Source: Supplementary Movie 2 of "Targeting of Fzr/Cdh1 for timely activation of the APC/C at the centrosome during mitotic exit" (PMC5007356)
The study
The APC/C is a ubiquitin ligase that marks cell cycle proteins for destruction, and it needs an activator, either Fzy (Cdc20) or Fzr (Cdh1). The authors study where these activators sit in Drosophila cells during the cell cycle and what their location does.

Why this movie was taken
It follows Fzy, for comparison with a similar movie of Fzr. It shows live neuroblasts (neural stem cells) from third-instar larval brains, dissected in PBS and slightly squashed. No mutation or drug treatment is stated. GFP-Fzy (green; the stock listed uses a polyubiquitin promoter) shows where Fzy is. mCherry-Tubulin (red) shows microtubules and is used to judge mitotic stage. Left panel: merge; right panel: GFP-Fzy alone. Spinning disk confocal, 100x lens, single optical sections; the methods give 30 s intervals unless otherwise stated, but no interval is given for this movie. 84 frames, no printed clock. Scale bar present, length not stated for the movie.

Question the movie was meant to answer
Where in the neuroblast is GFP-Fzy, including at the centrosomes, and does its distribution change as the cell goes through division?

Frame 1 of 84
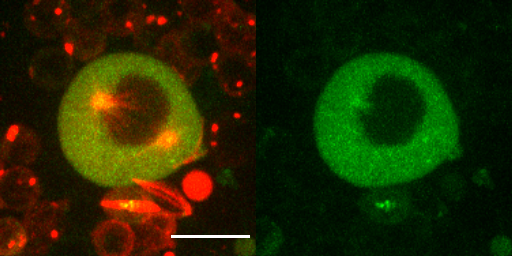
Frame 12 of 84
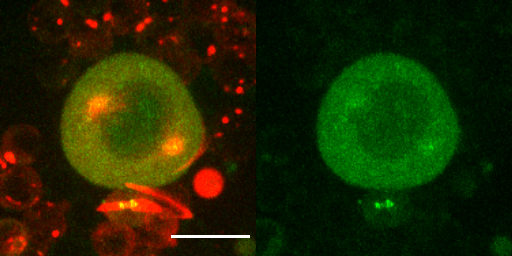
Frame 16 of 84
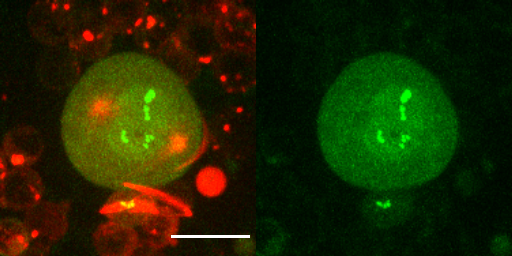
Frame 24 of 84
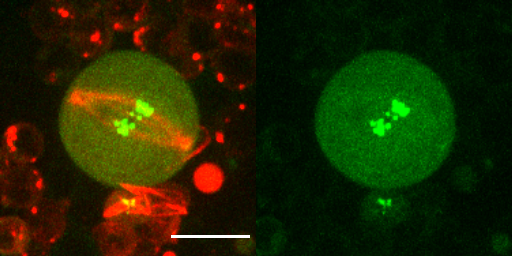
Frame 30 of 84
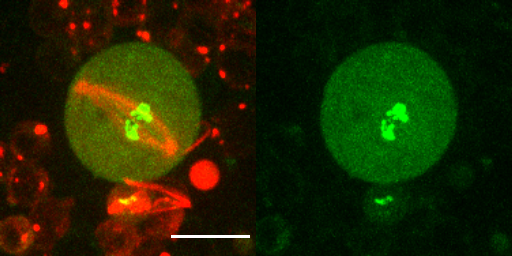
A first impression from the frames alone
Centrosomal Fzy may be biased toward the centrosome the neuroblast keeps. Seen: in prophase the centrosome beside the nuclear dent holds the sharper Fzy spot (clear at frames 5-10; about 1.5-2 times the cytoplasm, against 1.2-1.8 times at the other). That pole stays on the same side through division and becomes the neuroblast pole. It is also the only pole with a weak Fzy excess in late division (frames 56-64). Known: in larval neuroblasts the two centrosomes differ in age and pericentriolar material, and the retained one is the more active microtubule organiser. Inference: Fzy may follow this asymmetry, through shared scaffold material or a mitotic kinase, giving the two daughters unequal local APC/C activator. The ranges overlap, and a single section could favour one centrosome.

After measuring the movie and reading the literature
Kept centrosome looks modestly richer in Fzy
In the one fly neural stem cell filmed, the centrosome that the stem cell keeps usually shows somewhat more of the APC/C activator Fzy before division and again weakly late in division, but a single focal plane cannot tell a true bias from focus.

The deciding test, z-stacks of Fzy at both centrosomes in many cells, cannot be run: there is one GFP-Fzy movie, one cell, one optical section.

Neuroblasts divide unequally and their centrosomes differ: the apical one stays active in interphase and is kept by the stem cell; the basal one matures in prophase and goes to the small daughter (established). Does Fzy, the mitotic APC/C activator, share this bias?

Seen: on average both centrosomes carry Fzy in prophase, 1.70 times cytoplasm at the kept one and 1.50 at the other, against a maximum of 1.34 at fixed cytoplasmic spots. The kept one has the larger integrated excess in 11 of 13 frames of this one cell, by about a third; by peak, in 9 of 13. The kept centrosome can be followed to the neuroblast pole. In metaphase neither pole stands out. In frames 52-64 a weak excess lies on the neuroblast pole in 10 of 13 frames by one measure and 9 of 13 by another.

Against: the bias reverses in frames 12-13, just before the nuclear boundary disappears. The saturated tubulin area does the same, larger at the kept pole in 10 of the first 11 frames and smaller in 12-14. Fzy is therefore not shown to be unequal beyond aster size or focus. Late, the daughter pole's tubulin is itself faint, so missing Fzy there tells little, and its cap still marginally passes the noise limit in 4 of 13 frames. Bleed-through is excluded as the main cause.

Other movies, one cell each: Fzr goes the same way (11 of 11 frames, 1.52), Aurora A control modestly (1.22), Aurora A in fzr RNAi and RFP-Spd2 in two movies are near equal.

The paper plots more Spd2 and Fzr at the apical than the basal interphase centrosome (Fig. 5e,f), defines the apical one by its higher Spd2, and measured Fzy only there. Supplementary Fig. 4f shows this same cell and 4g a single Fzy curve. Later work links Spd2 asymmetry to APC/C-Fzr. The original GFP-Fzy paper was unavailable.

Inferred: ordinary centrosome asymmetry extending to Fzy is the likeliest reading (about 50%), with focus close behind (about 42%). Loading by Spd2 is not shown, since Fzy pulls down much less Spd2 than Fzr does. Cause, and any unequal APC/C activity in the daughters, are untested. What remains as new is small: a possible Fzy bias in one cell, in the direction the paper already plots for Fzr.

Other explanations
(1) Focus or tilt, about 42%. For: one section; Fzy and tubulin biases reverse together in frames 12-14; weak anticorrelation; late daughter-pole tubulin faint. Against: both asters stay bright and saturated in prophase, and N leads in most frames; but wide saturated asters cannot place a small Fzy spot in z. (2) Fzy-specific recruitment by Polo or a daughter-centriole factor, about 5%: nothing here tests it, and Fzy is not shown to exceed the tubulin pattern. (3) Tubulin bleed-through: Fzy vanishes at frames 16-50 while tubulin stays bright; excluded as main cause. (4) Noise: excluded for presence of Fzy at the centrosomes on average, not for the exact ratio.

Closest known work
PMC5007356 (source, opened): nearest; more Spd2 and Fzr at the apical than basal interphase centrosome (Fig 5e,f). What is left as new: the same direction for Fzy, in prophase, in 1 cell. PMC10074082 (opened, keyword passages): Fzr-dependent Spd2 degradation sustains neuroblast centrosome asymmetry; no Fzy bias in the passages read. PMC7433902 (opened, keyword passages): Polo and Centrobin asymmetry and basal maturation in prophase; different proteins. PMC2173543 (Raff 2002): tried, not in the open collection, so an earlier report of Fzy there cannot be ruled out.

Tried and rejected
Bleed-through (Fzy lost while tubulin stays). Identity flip at frame 38-39 (no flip seen). Simple D track after frame 57 (lost the pole; replaced by a cap search with a null). Aster area as evidence against focus: withdrawn, since it covaries with the Fzy bias. Spd2 amount as a full explanation: RFP-Spd2 near equal in two movies, weak Fzy-Spd2 pull-down. Idea that the authors' eight cells would settle it: withdrawn, as they are single sections too.

